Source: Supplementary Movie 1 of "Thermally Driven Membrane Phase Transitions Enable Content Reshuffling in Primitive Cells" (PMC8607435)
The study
The authors make vesicles from single-chain fatty acids, simple models of early cell compartments, take them through heating and cooling, and test what happens to the membranes and to material enclosed in them. There are no living cells.

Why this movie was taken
It is part of the basic description of how the vesicles respond to temperature. The sample is 50 mM myristoleic acid, prepared as vesicles in water-based buffer (the paper mostly uses Tris-HCl; the buffer and pH for this movie are not stated). It is filmed by epifluorescence on a hot stage, as one greyscale panel; the fluorescent label is not named for this movie. The inset at lower left is a temperature gauge from 25 to 95 °C; the blue marker is at 25 °C in both the first and last frames. The paper's ramps run at 0.1 °C per second, but no clock is printed and the playback speed is not stated. Scale bar 10 µm.

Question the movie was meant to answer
Do the appearance, size and motion of the fatty acid structures change with temperature, and if so, how and when?

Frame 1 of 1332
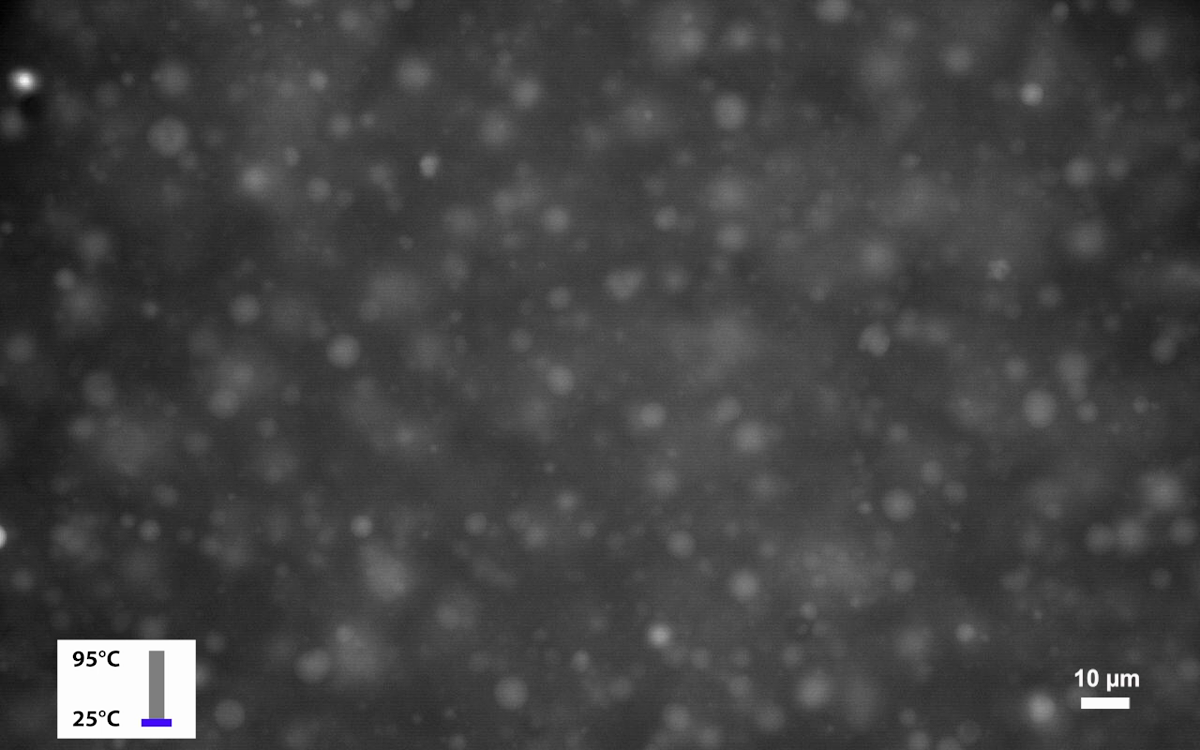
Myristoleic acid, a 14-carbon single-chain fatty acid with one cis double bond, assembles itself into these compartments, with no proteins or living cells involved. In other work, such membranes form when the headgroups are partly protonated, so that neutral acid and charged soap hydrogen-bond into a bilayer. Molecules flip across it and exchange with dissolved monomers and micelles far faster than phospholipids do. At 50 mM, the lipid is well above the few millimolar usually needed for vesicles. Heating will test that balance: it changes chain packing, solubility and headgroup ionization, and Tris itself becomes more acidic when warmed, so vesicles could persist, leak, dissolve, fuse or become oil droplets.

At 25 °C the sample is a dispersed, mixed-size population: mostly separate round bodies, from about a micrometre to roughly 8 µm across, with a few brighter or irregular ones that may be small clusters. Blurred neighbours show that they are suspended at many depths. The larger bodies look like evenly filled discs without a distinct bright rim, which would fit dye in the lumen, multilayered vesicles or lipid-rich droplets; with the label unnamed and no optical sectioning, this frame cannot separate these. The diffuse glow between them probably combines out-of-focus vesicles with free dye or unresolved small aggregates. Motion cannot be judged yet.

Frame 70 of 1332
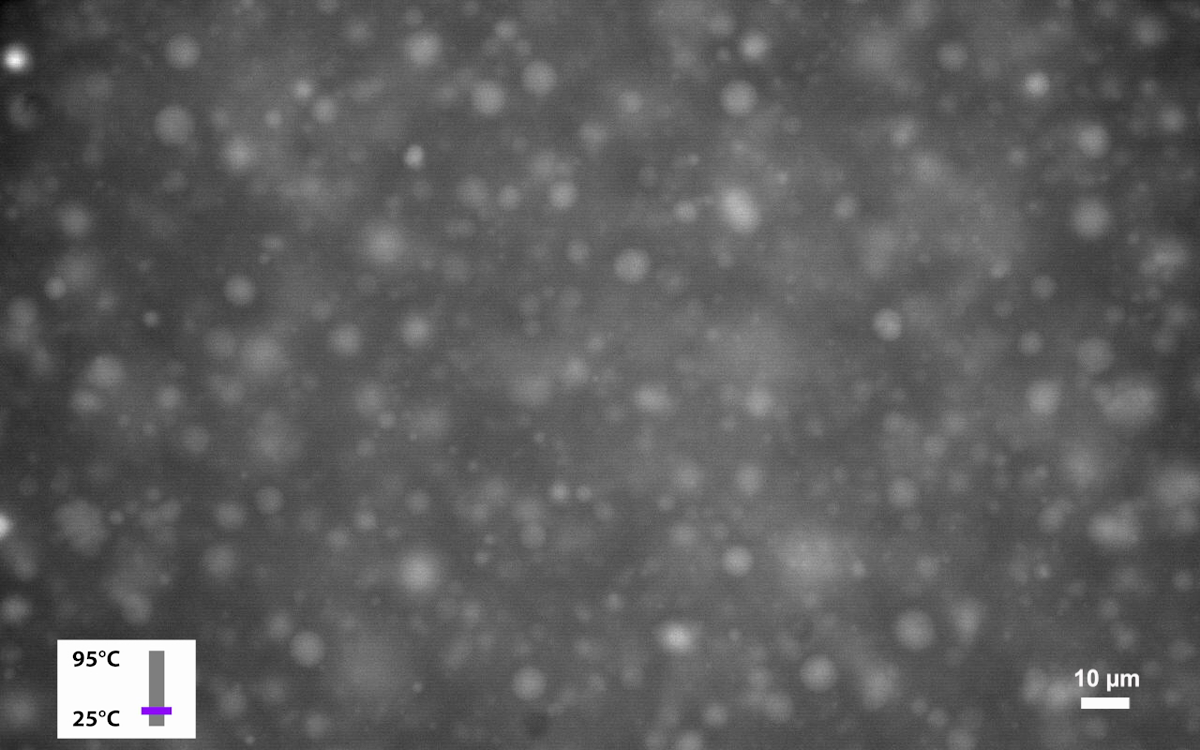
The fatty acid compartments withstand this first warming: the gauge reads about 37 °C, and the population is still separate, round bodies of about the same size range. The larger body near the upper left stays about 7 to 8 µm across and evenly filled. That argues against substantial dissolution, swelling or coalescence so far, though leakage would be hard to see without knowing what is labelled. Probably the unsaturated chains were already fluid at 25 °C, so warming makes the bilayer more mobile without crossing a chain-melting transition.

Motion can now be judged: many bodies shift only a few micrometres while keeping much of their arrangement, consistent with slow thermal motion plus weak flow in the warming fluid. A bright pair appears near the upper centre, but bodies also move through the focal plane, so overlap is as likely as adhesion. Brightness rises and falls for bodies and background together, as uneven illumination or exposure would produce, so it gives no clear evidence of dye release.

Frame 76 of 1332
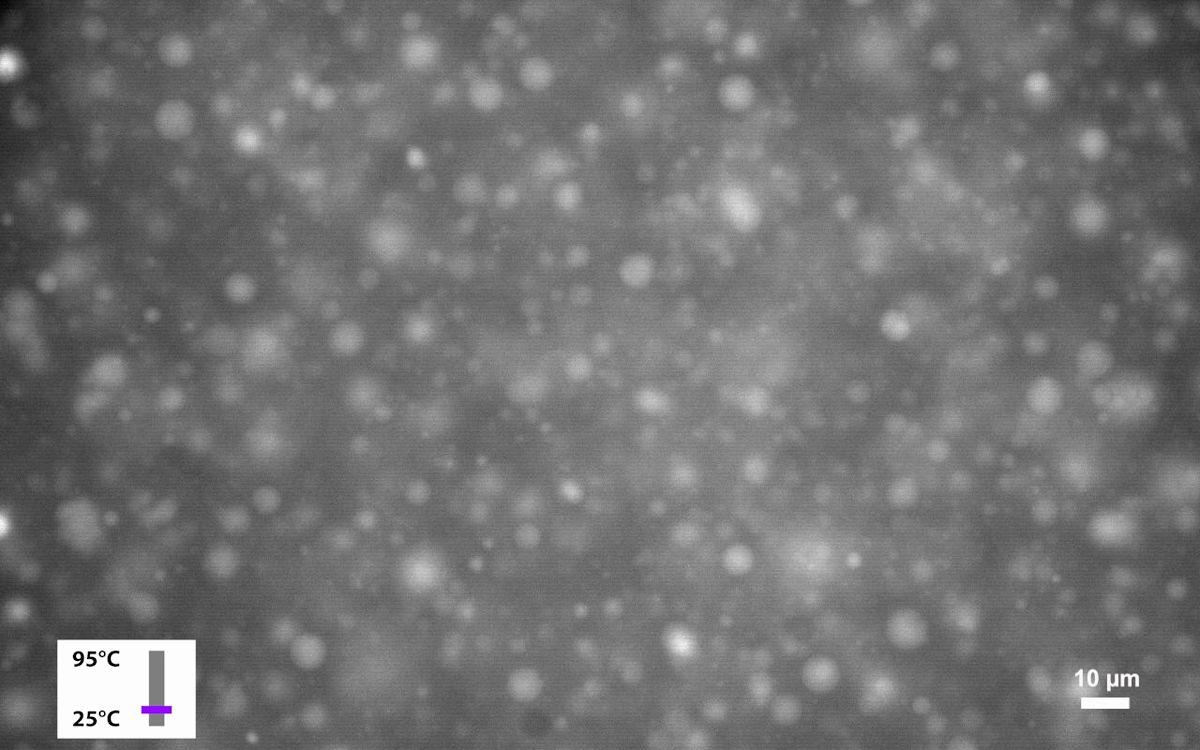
The fatty acid population is still stable: the gauge has barely moved, to about 38 °C, and the larger bodies keep their size and even filling. So far nothing points to dissolution or conversion to large oil droplets.

Many bodies have moved about 1 µm, with neighbours going in different directions, which favours thermal jostling over a shared flow. The steps are already somewhat larger than at 25 °C, about 0.7 µm against 0.55 µm over three frames, as expected if warmer, thinner water lets the bodies diffuse faster.

Near the centre, two small bodies about 5 µm apart come together and now appear as one brighter, slightly elongated spot. They may have touched, but with no depth information they could simply overlap, and fusion is not shown. The bright pair in the upper centre stays together, which slightly strengthens the case for adhesion. Some larger bodies near the left and right edges have lumpy or grainy outlines, so they are probably clusters of smaller vesicles that have stuck without merging. The brighter background is within the movie's brightness fluctuations, so it does not indicate leakage.

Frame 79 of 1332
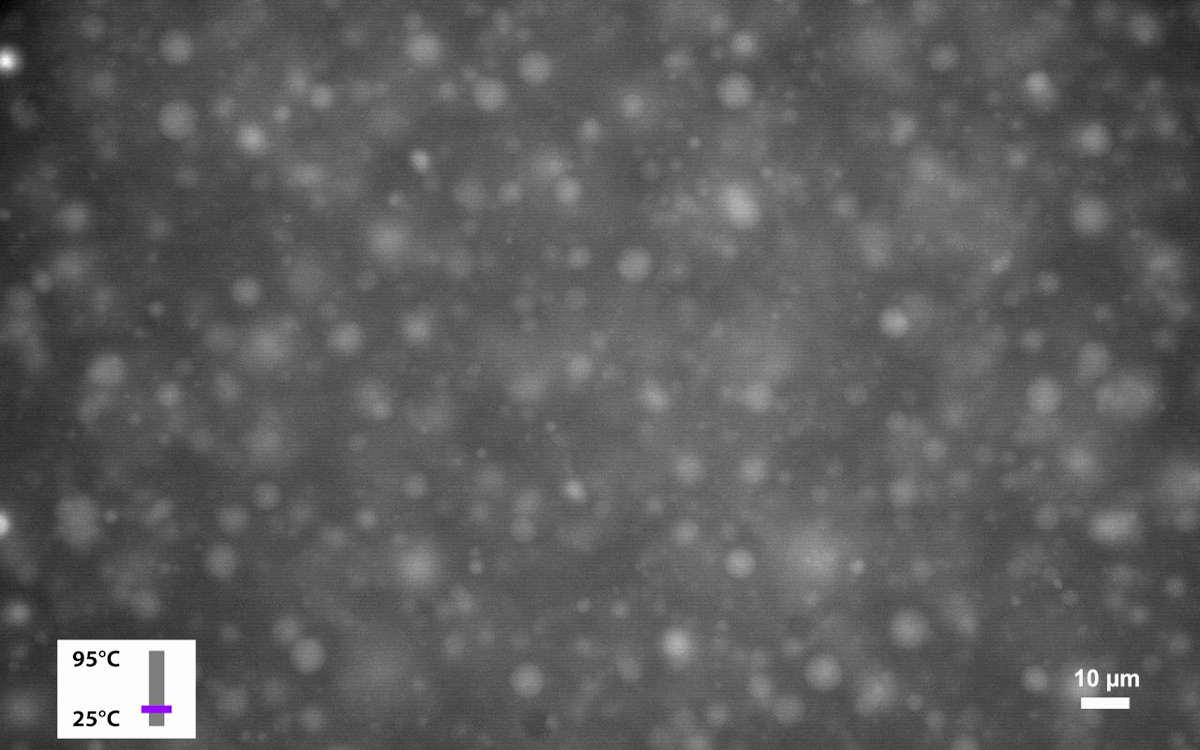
The fatty acid compartments are still only jostling. The gauge reads about 39 °C, and no body clearly swells, shrinks, dissolves or fuses. If the sample was heated at the paper's 0.1 °C per second, the gauge's climb of about 0.18 °C per frame means these three frames cover about five seconds and half a degree. In that time, a 5 µm sphere in free warm water should diffuse about 1.7 µm, while many bodies here shift only about 0.5–1.5 µm. Diffusion can therefore account for the motion, probably slowed by crowding or by the nearby glass.

Left of centre, a small body moves from about 5 to 3 µm from a larger, blurred one until their images overlap, but contact is unproven. The upper-centre pair and the lumpy body near the left edge stay together, favouring adhesion. The right-edge body has lost its grain, so that texture was poor evidence for a cluster. The overall dimming is within the brightness fluctuations already seen and does not indicate lipid loss.

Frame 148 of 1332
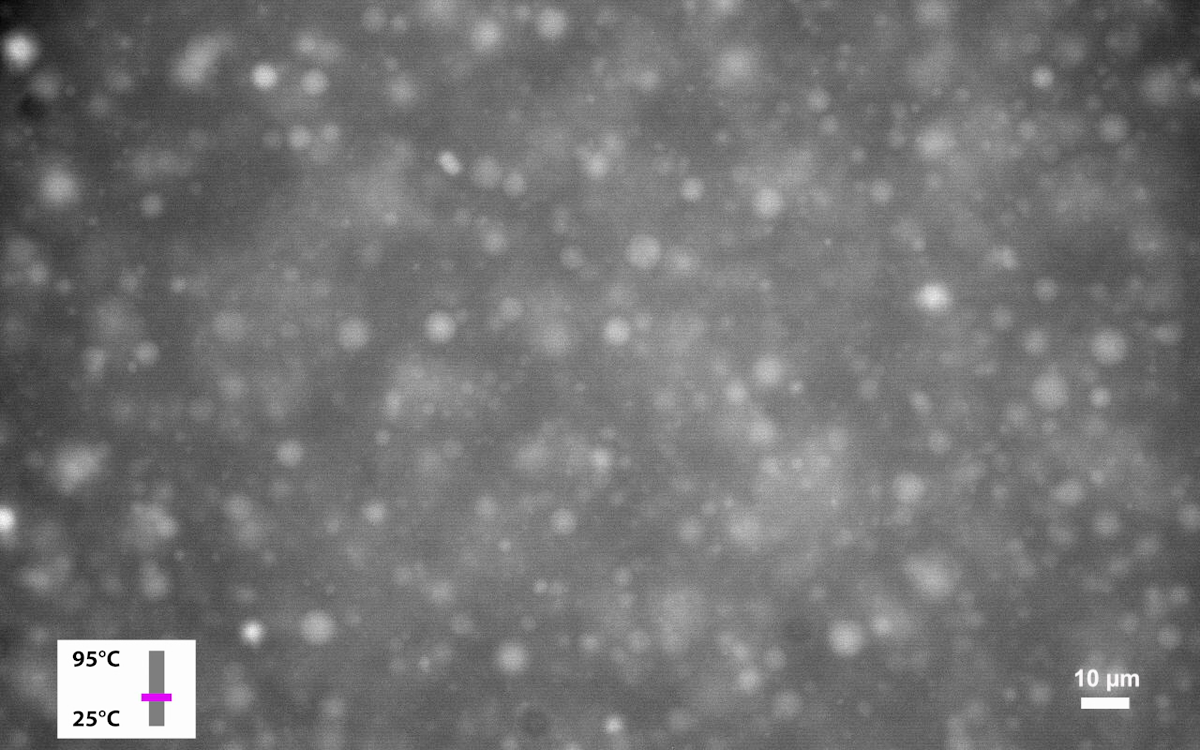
The fatty acid compartments are still intact as the gauge climbs from about 39 to 51 °C, and round bodies still span about 1–8 µm. With no dissolution or growth of oil droplets, the lipid probably remains in membranes, though leakage remains untestable.

Weak flow now adds to diffusion: the population drifts slowly in broadly one direction, roughly 1–6 µm over the interval depending on the region and fastest at the upper left, so some bodies end up many micrometres away while one left of centre moves only about 2 µm. Thermal convection is possible.

Near the left edge, two neighbours converge into one brighter, blurred body; coalescence is possible, but so is stacking in depth. Two upper-left bodies about 15 µm apart now appear as one elongated shape, so they have not visibly rounded into one. The small bright doublet left of upper centre travels about 6 µm still two-lobed, favouring adhesion without fusion. The signal dims, then recovers, so it does not indicate loss of lipid.

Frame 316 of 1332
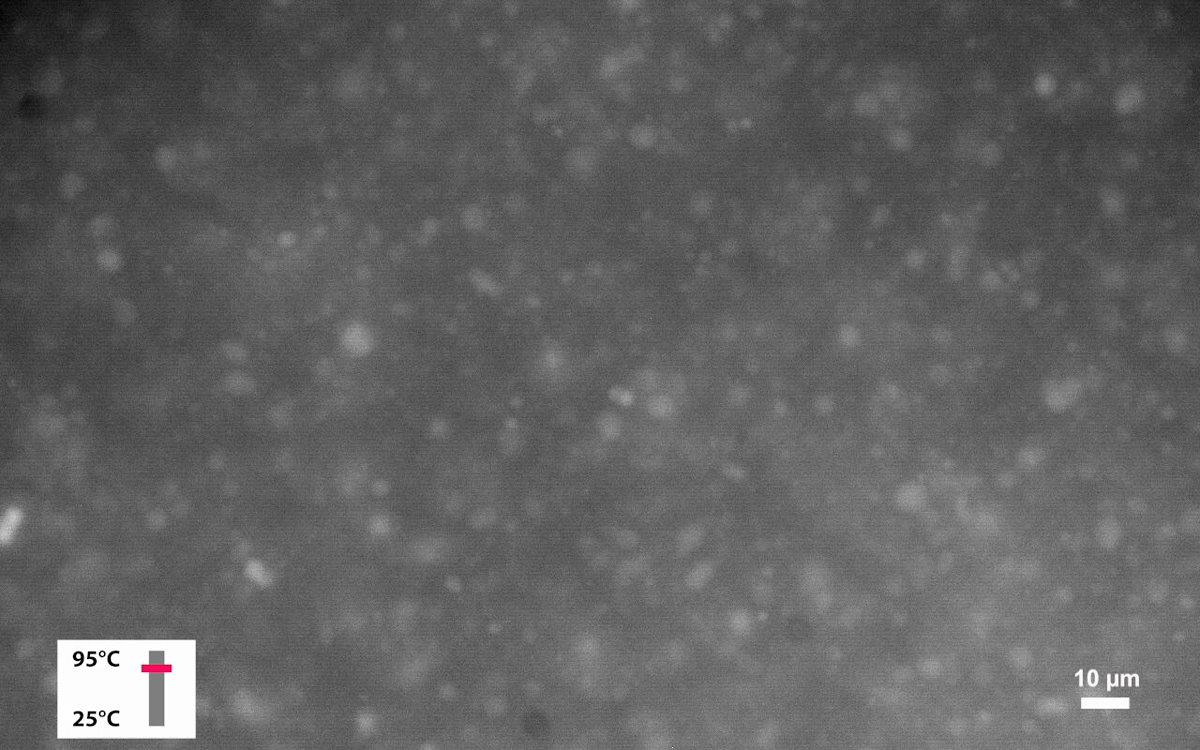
The fatty acid bodies survive heating from about 50 to 80 °C as discrete objects, but they fade and fewer large, bright ones remain. Many round bodies of about 2–4 µm persist, with a few near 7 µm. No large oil droplets appear, so wholesale phase separation is not yet visible.

Unlike the earlier fluctuations, this fading is gradual and falls mainly on the bodies: their contrast drops by roughly 45%, while the glow between them falls only about 10%. Weaker fluorescence when hot, or bleaching, should dim both together, so label or lipid is probably leaving the bodies for the surroundings, through leakage, faster lipid exchange or partial dissolution. Loss of large bodies is uncertain because flow and focus replace much of the population.

A bright body at the left edge barely moves, so it is probably stuck to the glass while others drift past. Several bodies now look doubled or elongated in different directions. Some may be adhering pairs, but rapid independent motion recorded within one frame could look the same. The jostling has sped up: mean-square steps roughly double from about 50 to 80 °C, close to the rise expected from hotter, less viscous water.

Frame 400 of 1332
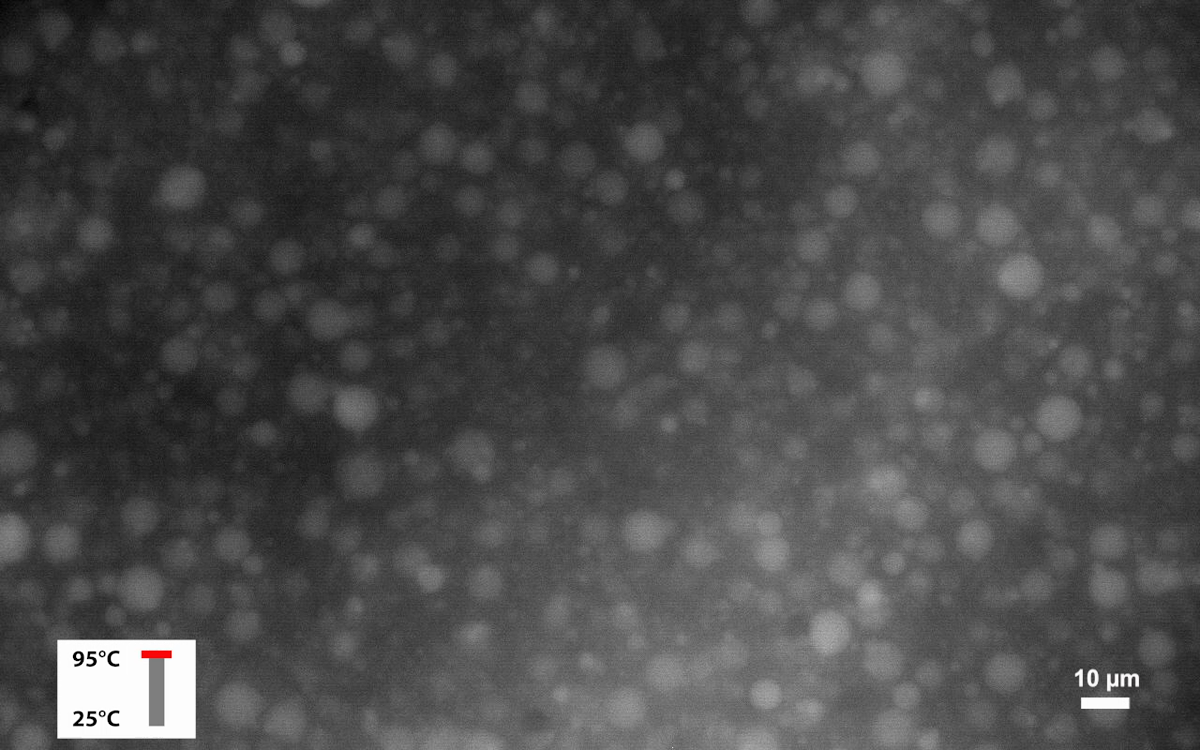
The fatty acid now appears to reorganize, probably from membranes into oil-like droplets. Between the low 80s and upper 80s °C, the old population fades to faint bodies. From around 90 °C, smooth round bodies appear across the field and grow, and by 95 °C many are 5–7 µm and the largest about 9 µm. The background between them darkens on the left, as expected if label and lipid collect into a separate phase. Heating probably protonates more headgroups, especially if the buffer is Tris, leaving too little charged soap to stabilize bilayers. Neutral acid would then separate, with droplets growing by coalescence and lipid uptake, though no single merger is resolved. Buoyant droplets rising into focus could add to the apparent growth, and large vesicles are not excluded.

The bright body stuck at the left edge gives way to thin curved threads and loops, then disappears in the mid-80s °C, before the droplets appear; perhaps it was a layered aggregate unravelling. The bodies' earlier loss of contrast may have been the first stage of this change.

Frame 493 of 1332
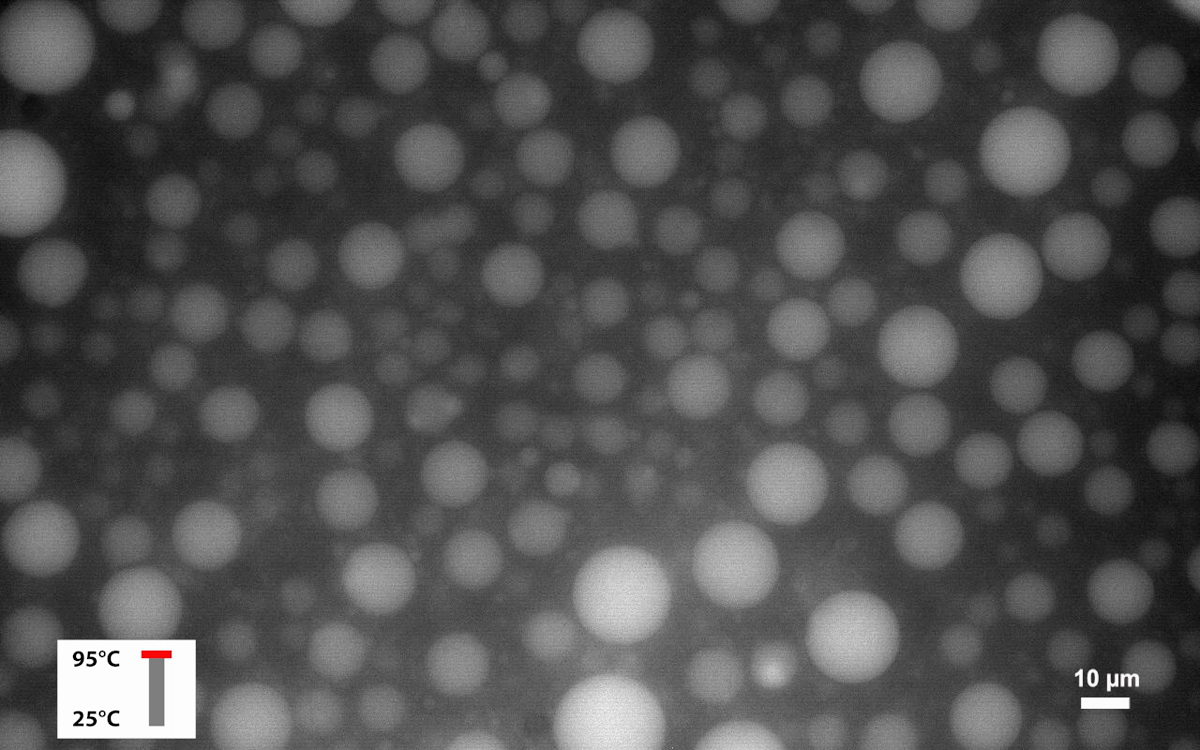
The fatty acid droplets are now coarsening by coalescence, while the gauge stays at 95 °C. Many reach 12–18 µm and the largest about 23 µm, up from 9 µm, as the crowd of small bodies thins. No single merger was resolved before, but now right of centre a droplet first takes in a small neighbour to reach about 14 µm, then joins a 12 µm one to form a round body of about 17 µm, and a touching pair at the bottom edge becomes one. Pooled volume predicts about 17 µm for that second step and pooled surface about 19 µm. Droplets that do not merge widen by only about 3–5% over each 30 frames, and small ones do not shrink, so they are probably sweeping up tiny bodies, with little molecular transfer through the water from small to large (Ostwald ripening).

The larger bodies are brighter and evenly filled, and quickly become round after merging, as expected for label dissolved in liquid lipid with surface tension. This strengthens the oil-droplet reading, although dye-filled giant vesicles are not strictly excluded. After an early rearrangement the survivors barely move, so they have probably floated up against the upper glass, which would slow further encounters.

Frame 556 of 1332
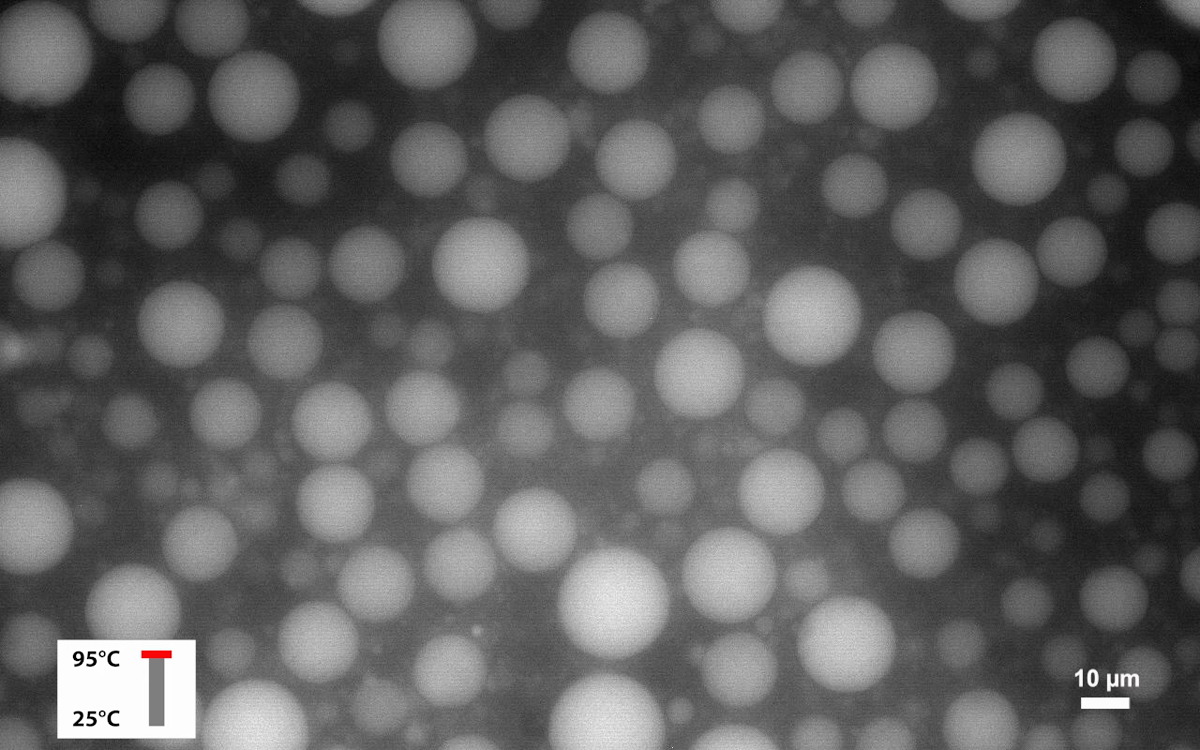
The fatty acid droplets keep coarsening by coalescence at 95 °C. The largest stay near 23 µm, but mid-sized droplets catch up, and many small bodies between them disappear, probably absorbed. Right of centre, a nearly touching pair, roughly 14 and 16 µm across, becomes one round droplet of about 20 µm. That is close to the 19 µm expected if two liquid spheres pool their volume, which supports oil droplets: fusing vesicles would have excess membrane to lose before becoming round. Two smaller pairs near the centre also give way to single droplets.

Growth is uneven. Well-spaced droplets along the right side hardly change, again arguing against strong Ostwald ripening, whereas crowded central and left regions coarsen quickly. I suggested that slow movement would limit encounters, but growth itself and delivery of small bodies evidently keep merging going. Bright irregular bodies briefly overlap two left-of-centre droplets, which then look evenly filled; these may be label-rich aggregates being absorbed, or simply passing at another depth.

